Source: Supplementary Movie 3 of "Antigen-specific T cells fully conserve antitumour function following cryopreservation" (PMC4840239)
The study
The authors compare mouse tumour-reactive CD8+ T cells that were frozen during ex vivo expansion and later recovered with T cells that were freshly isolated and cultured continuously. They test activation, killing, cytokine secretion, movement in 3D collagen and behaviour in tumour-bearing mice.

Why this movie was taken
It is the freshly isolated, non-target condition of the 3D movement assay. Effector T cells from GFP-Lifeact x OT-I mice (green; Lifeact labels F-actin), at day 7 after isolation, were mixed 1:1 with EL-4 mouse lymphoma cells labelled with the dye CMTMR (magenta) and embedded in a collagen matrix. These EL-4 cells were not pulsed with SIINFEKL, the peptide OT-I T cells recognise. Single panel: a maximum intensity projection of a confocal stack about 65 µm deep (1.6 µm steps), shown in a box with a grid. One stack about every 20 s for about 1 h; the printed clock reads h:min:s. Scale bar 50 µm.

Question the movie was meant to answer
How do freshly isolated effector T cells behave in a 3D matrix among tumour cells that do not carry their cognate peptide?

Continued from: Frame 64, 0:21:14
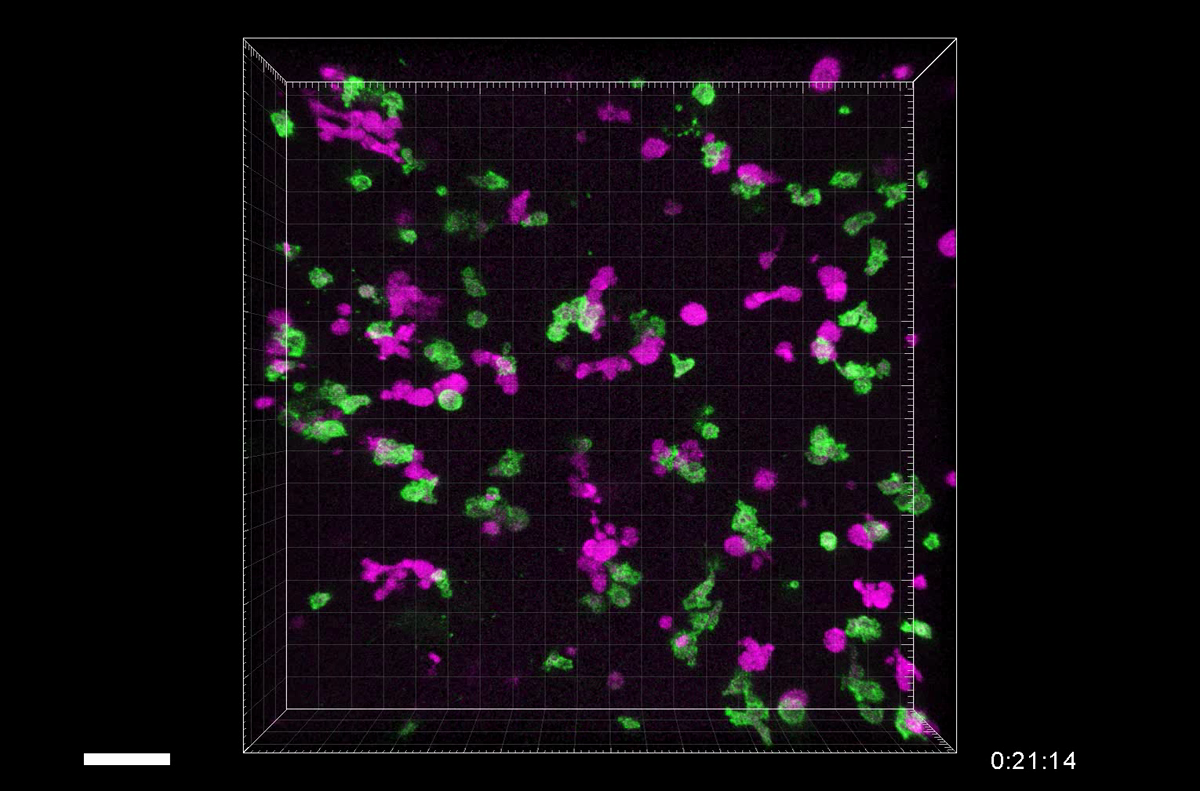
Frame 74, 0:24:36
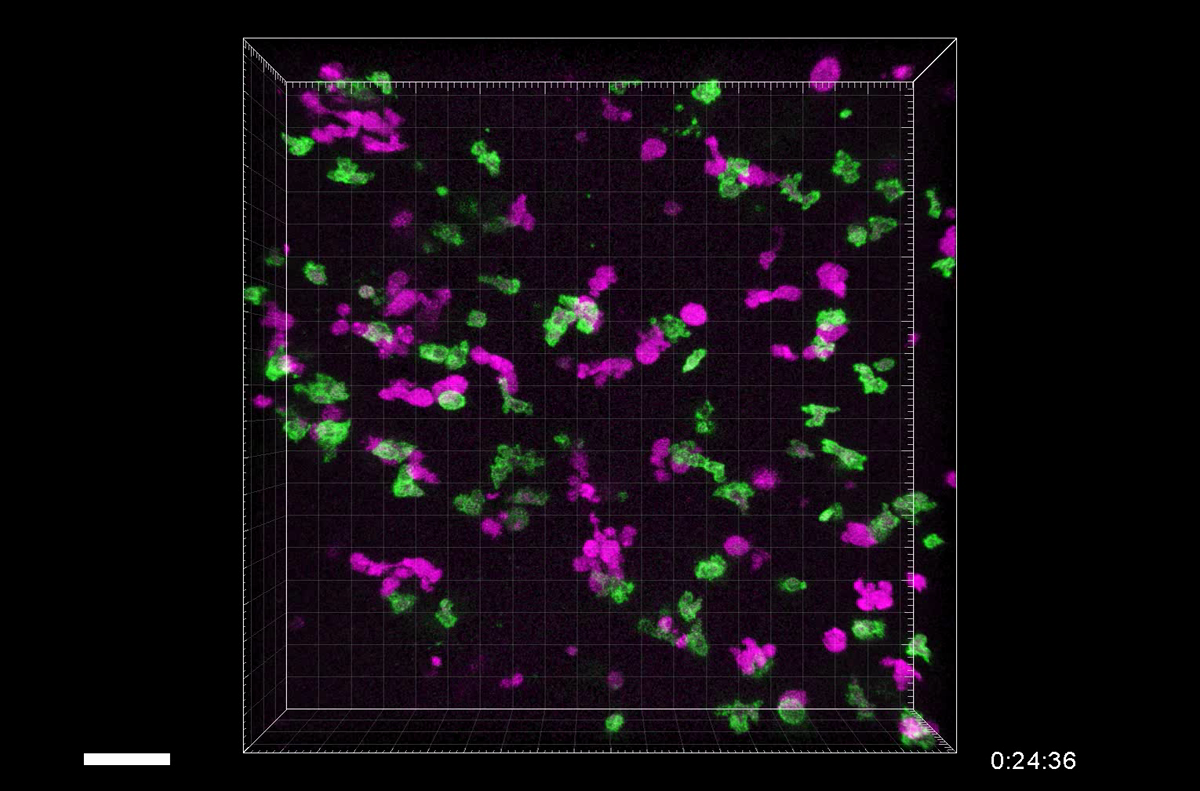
The T cells keep cycling through polarisation, release and renewed contact. The two T cells beside a rounded EL-4 cell right of centre part. One backs off about 16 µm and draws in its tail; the other threads across the EL-4 cell to its far edge, where it probably joins a T cell below. The crossing cell's rear is the last part to leave: it shrinks to a Lifeact-rich dot at the EL-4 surface by 23:56 and is gone 20 s later. This supports the uropod as the last attachment to yield, probably once contraction overcomes its adhesions; the EL-4 cell keeps its dye and outline. The free T cell that had shrunk to a dot reappears at the same spot, so it had left the imaged depth and had not fragmented. Nearby, the compact T cell released earlier lengthens into a spindle and moves off, so a rounded form can be a pause rather than a fixed, non-motile state.

T-cell clusters also loosen: one splits, and a cell leaving another crawls roughly 30 µm in projection, about 9 µm/min. Contact still forms, as a T cell climbs onto an upper right EL-4 cell already touched by another. Lower down, small dye-bearing bodies become more exposed as T cells shift, favouring surface contact over uptake there. The central cluster and several rounded T cells remain, with no clear killing.

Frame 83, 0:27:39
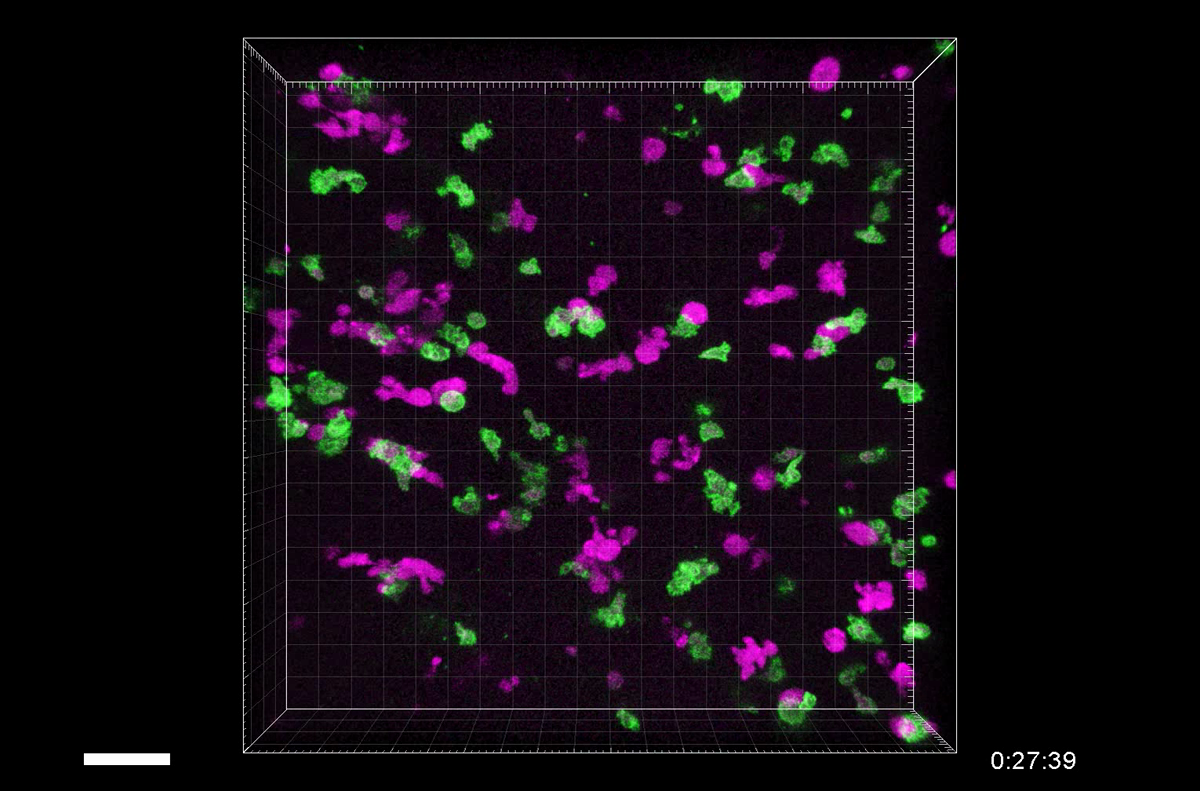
The T cells go on leaving unpulsed EL-4 cells by the sequence seen before: the body goes first, the rear follows. The T cell over the lobed EL-4 cell below centre shifts its mass onto a neighbouring T cell within a minute, while a narrow tail still points back and retracts over the next minute or so. This again fits contraction pulling in the uropod. The exposed EL-4 cell keeps its dye, but its lobes surround a dark gap; this could be ordinary lobing or two cells, and damage cannot be excluded from this view.

To the right, a free T cell tapers, shortens and travels about 35 µm in projection, roughly 11 µm/min, passing a fainter T cell to reach another EL-4 cell. Left of centre, another T cell leaves an elongated EL-4 cell, and one drops from the lower EL-4 clump, so release is widespread.

One F-actin-rich body in open gel enlarges, probably because a second T cell joins it from another depth. The central cluster rearranges without dispersing, and rounded T cells stay put.

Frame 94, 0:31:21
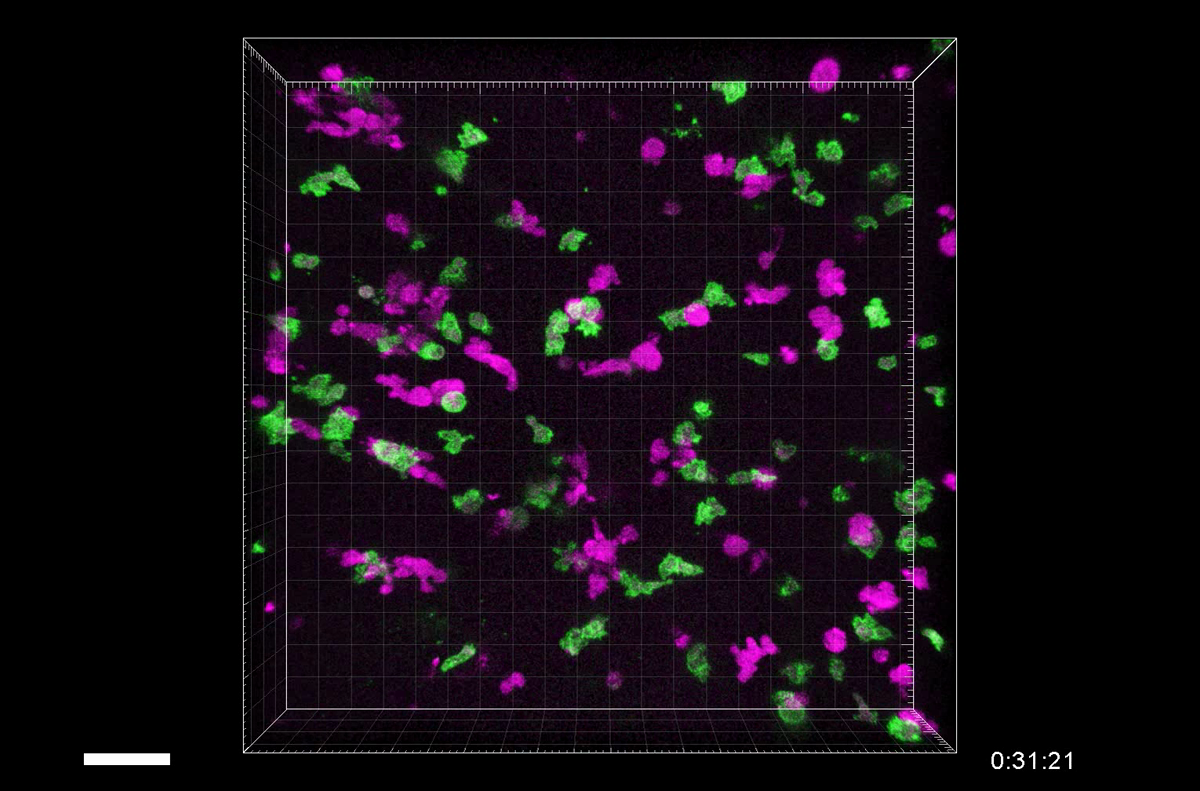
The T cells' release from unpulsed EL-4 cells is not lasting avoidance: the lobed EL-4 cell exposed earlier below centre is soon visited again. The neighbouring T-cell cluster elongates and splits within about 1.5 minutes; one member reaches this EL-4 cell while another stays free, and a T cell from above joins the contact. The EL-4 cell keeps its dye, so the dark gap between its lobes is still no evidence of killing.

To the right, a T cell probes an EL-4 cell with a narrow front, draws back, then crawls over its face and extends beyond the far side. Actin-driven protrusion is probably testing the surface before the body commits, and no stop signal follows. Further up, one of two T cells flanking an EL-4 cell detaches within about 1.5 minutes; the other stays, so the same tumour cell supports both brief and longer contact.

One T cell instead spreads around a rounding EL-4 cell near the right edge, although stacking could mimic wrapping. The central cluster and several rounded T cells persist.

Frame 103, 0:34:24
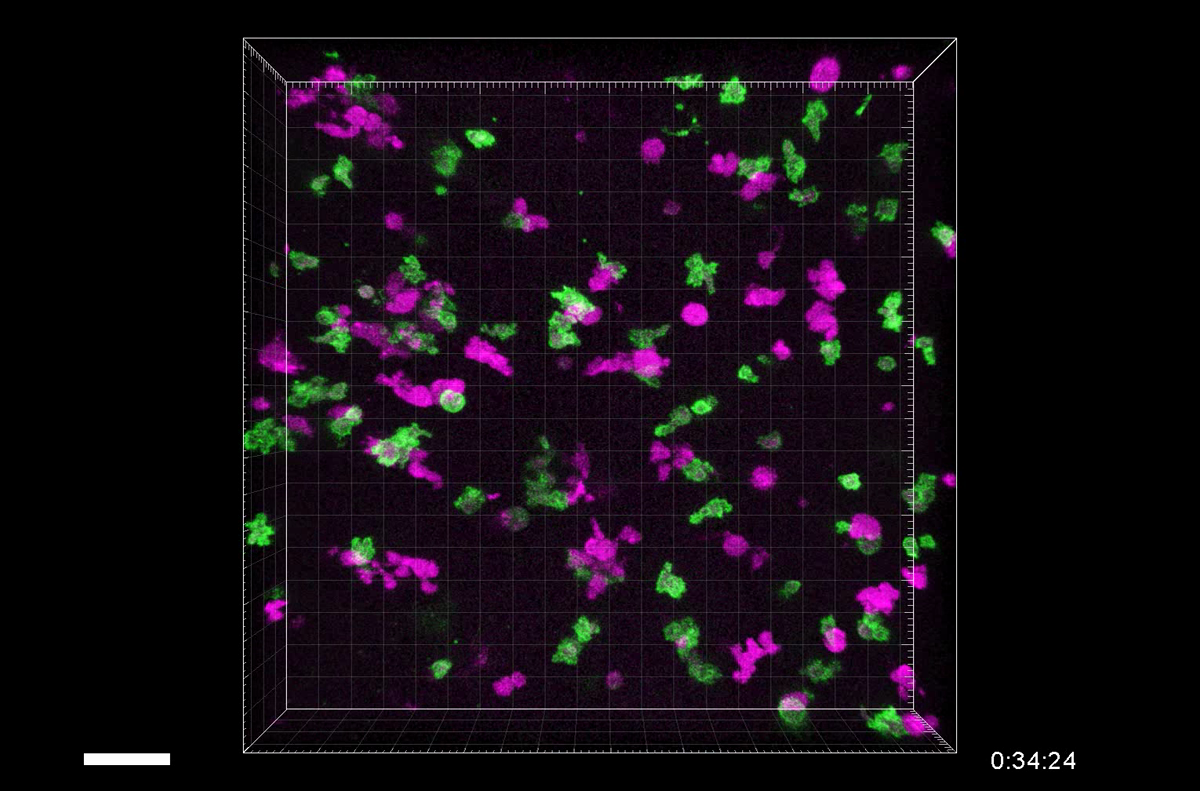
The T cells keep abandoning unpulsed EL-4 cells, and a partner shared by two of them can lose both. Right of centre, the two T cells flanking a round EL-4 cell both clear it within about a minute; one then crawls to the tailed EL-4 cell below. The bare cell stays smooth and dye-bright. The T cell that had crawled across another EL-4 cell doubles back about 17 µm in a minute to a T cell on a neighbouring lobed EL-4 cell. Its front and rear probably swapped roles, which fits free search without a receptor stop signal.

One of the rounded T cells, left of centre and fixed in place since the start, now polarises. It elongates at about 31:40, and crawls some 15 µm by the end, so at least this cell was paused and alive, not dead or stuck. A free T cell crawls about 27 µm to an EL-4 cell beside the central cluster. Below centre, a T-cell pair splits: one member moves onto the lobed EL-4 cell while the other shortens in open gel.

Near the right edge, the rounding EL-4 cell regains an exposed face as its Lifeact coat shifts aside, so surface contact or stacking now seems likelier than wrapping. No clear killing appears.

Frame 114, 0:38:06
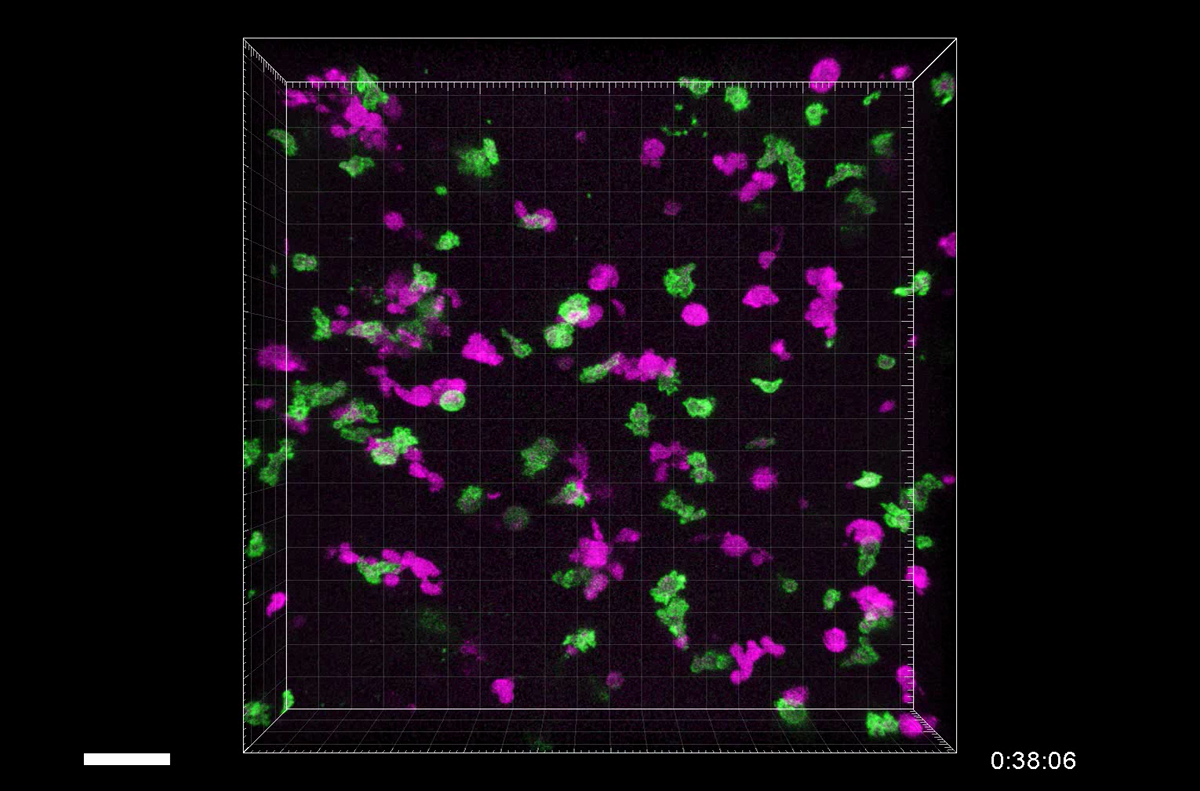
The T cells use unpulsed EL-4 cells as surfaces to crawl along, and the tailed EL-4 cell right of centre shows it most clearly. A T cell climbs onto its body within about 40 s, travels along its length and reaches the tail tip, roughly 35–40 µm in projection at about 10 µm/min, as fast as T cells in open gel. Receptor scanning evidently brings no arrest here; weak, quickly renewed integrin adhesions probably provide grip without anchoring a synapse.

Release continues elsewhere. One T cell leaves a round EL-4 cell at the lower right within about 40 s, and another abandons an upper-right pair to join a fellow T cell; all these EL-4 cells keep their dye. A T-cell pair separates while another forms below it, so homotypic contacts also turn over. The once-rounded T cell left of centre crawls on with a long thin tail.

Farther left, a small round body, immobile since the start and ringed by Lifeact-bearing fragments, loses nearly all its Lifeact and most of its dye-channel signal between 35:45 and 36:05, leaving a faint haze. Loss that abrupt, beside neighbours that do not change, fits membrane rupture of a cell that was already dying. No intact T cell touches it, so it is not evidence of contact killing, and its identity is unclear because it carries both signals. T cells on the central EL-4 cell and another rounded T cell to its left stay put.

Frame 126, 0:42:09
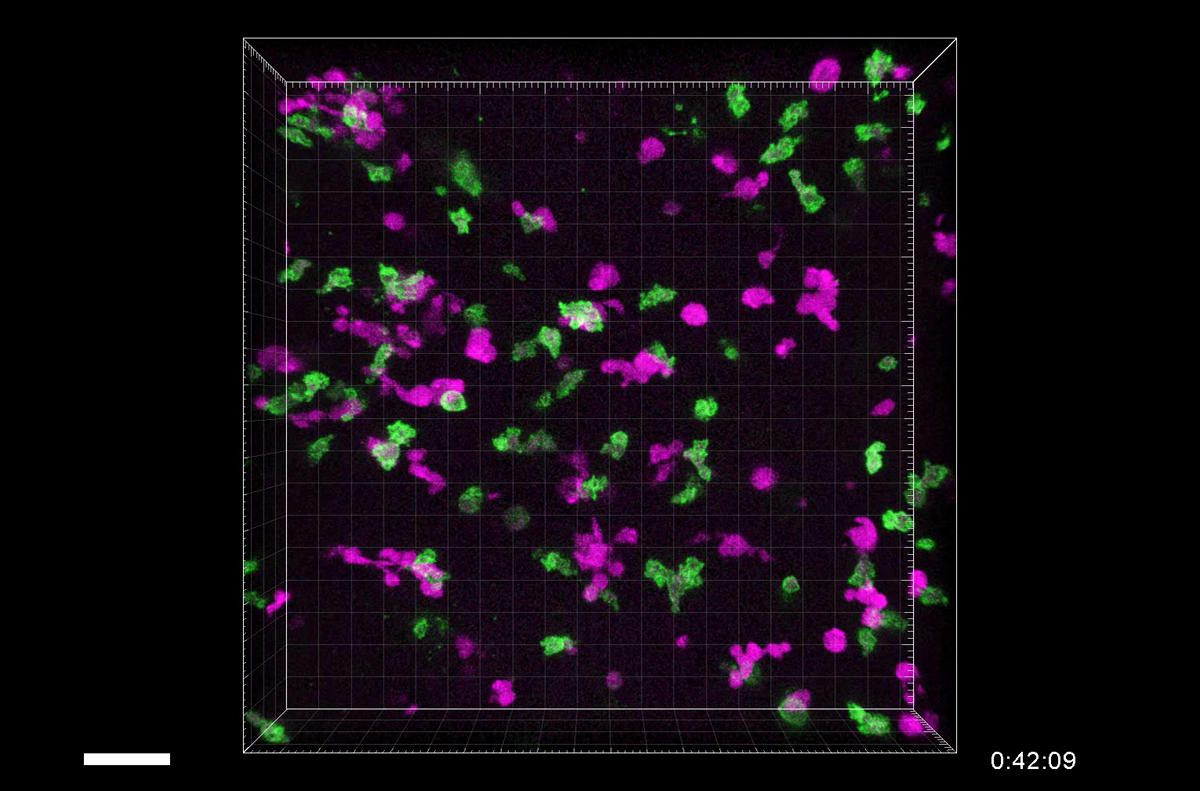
The T cells still crawl across unpulsed EL-4 cells without arresting. On the elongated EL-4 clump at lower left, one T cell travels about 30 µm in projection along the surface, roughly 7 µm/min, re-exposing lobes that keep their dye. At the upper right corner, another comes in from the side, overlaps an EL-4 cell by about 40:07 and lies on its other side by the end, probably by pulling on short-lived adhesions.

Release follows too. The T cell at the tailed EL-4 cell's tip detaches by 41:28 as a spindle, while another stays on that cell's body. Below centre, a T cell retracts from a small dye-bearing body and leaves it in place, so this was surface contact, not uptake.

In open gel, a compact F-actin-rich body broadens and becomes two T cells within about two minutes. Two stacked cells separating seems likeliest, though division is not excluded.

The central EL-4 cell remains covered, and the rounded T cell to its left does not move. No clear killing appears.

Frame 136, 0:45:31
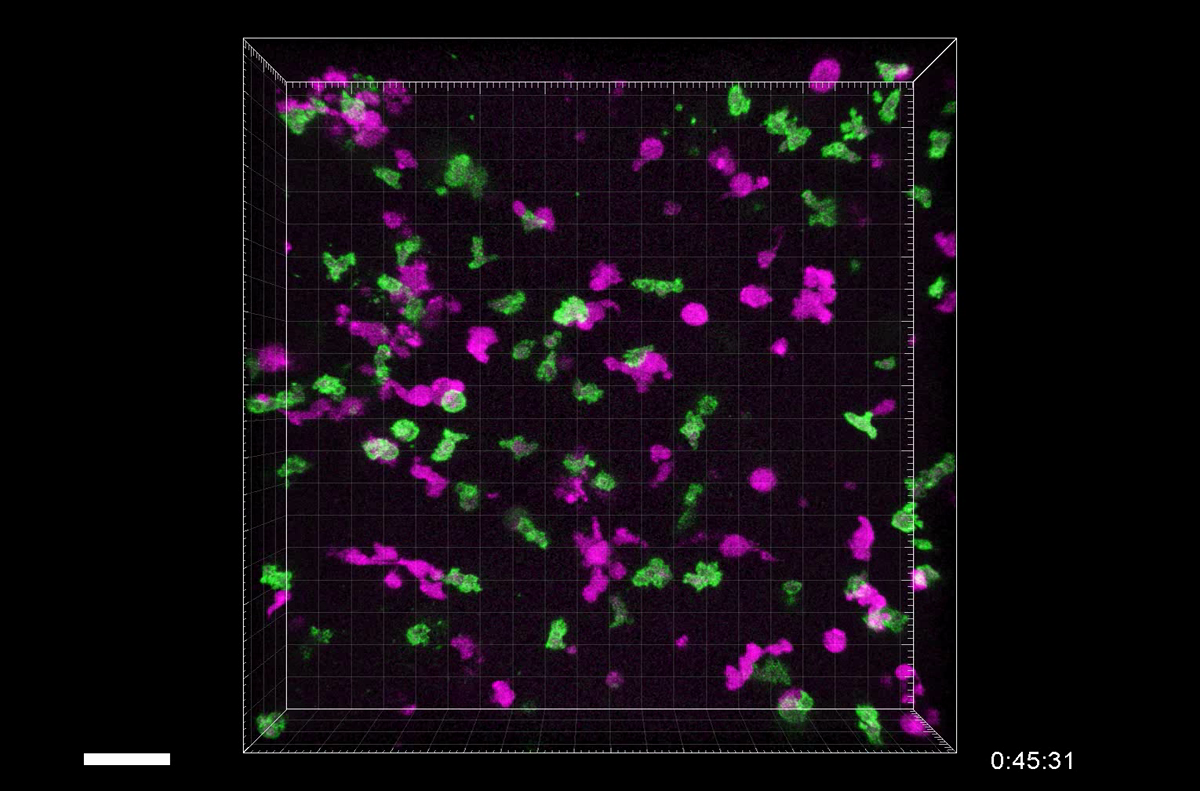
The T cells keep clearing unpulsed EL-4 cells, even where several have crowded together. On the upper-left EL-4 clump, a broad Lifeact-rich cover lasts until about 43:50, then breaks into separate T cells at its margins, exposing a face that still holds its dye. The T cell on the elongated lower-left clump reaches its end and carries its body beyond it, but a narrow rear keeps touching the EL-4 tip, so travel along this tumour surface has not yet ended in release.

T-cell groups come apart too. One member of a pair crawls about 35 µm in projection at 10 µm/min while its partner lags. Below centre, the joined T cells resolve into two, and another T cell stretches into a long strand with its neighbours before they separate, probably by rear contraction overcoming weak adhesions.

Search resumes afterwards: on the right, a T cell polarises and its front reaches a small EL-4 cell. At the central EL-4 cell the T-cell cover compacts to one side, so persistent contact there is not static. The rounded T cell nearby stays put, with no clear killing.

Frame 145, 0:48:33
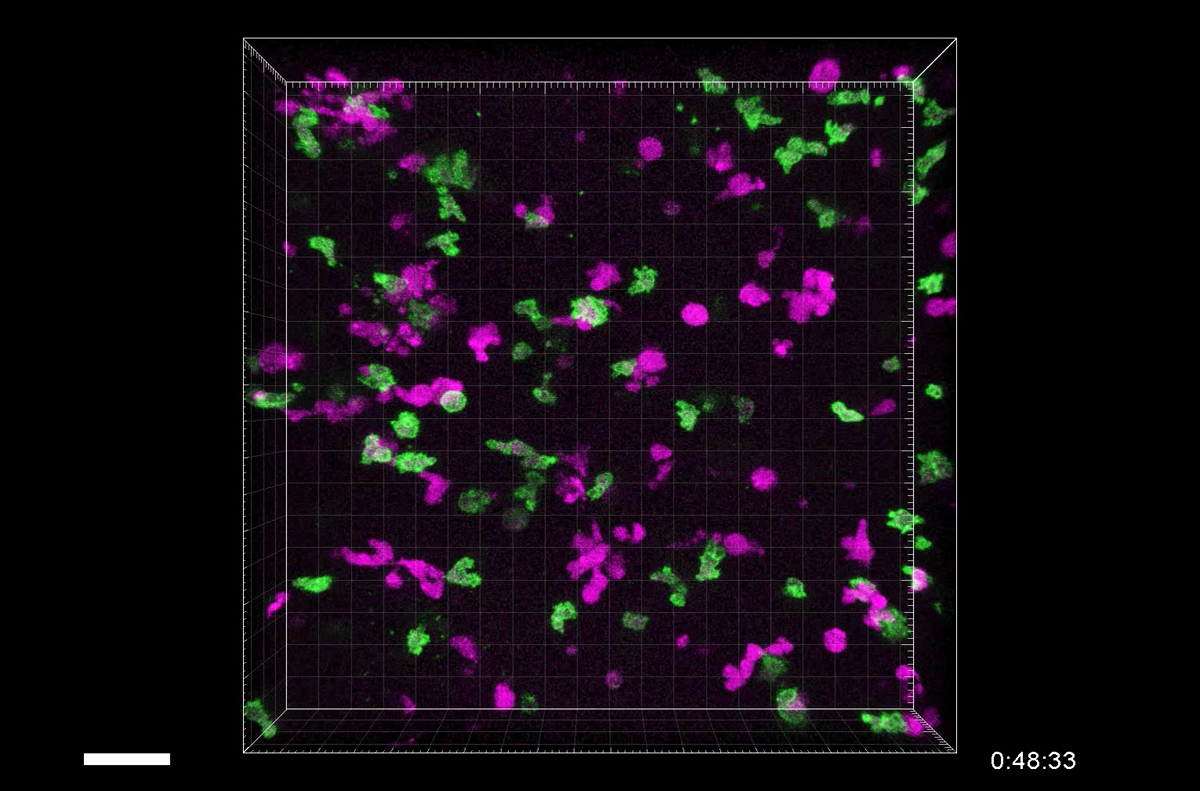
The T cells still treat contact with unpulsed EL-4 cells as optional. On the right, the T cell whose front had reached a small EL-4 cell pulls that front back by about 47:12 and stays clear. Below the centre, another leaves an EL-4 face, about 20 µm in projection at 7 µm/min, and meets a fellow T cell. At the lower left, a third lengthens and crawls off similarly fast, leaving its dye-bearing neighbour behind.

New contacts form: at the lower right a T cell reorients toward an EL-4 cell, and a T-cell pair meets, then splits, one member reaching an EL-4 tail. One T cell also passes a blurred, stationary one, so its path was not blocked.

The cover on the central EL-4 cell spreads back over its face, so contact there stays mobile. The T cell at the end of the lower-left clump swings back against it and is still touching at the end. An arm of the lobed EL-4 cell becomes a separate-looking body of two joined lobes; with no T cell seen on it, reshaping or spontaneous blebbing seems likelier than killing.

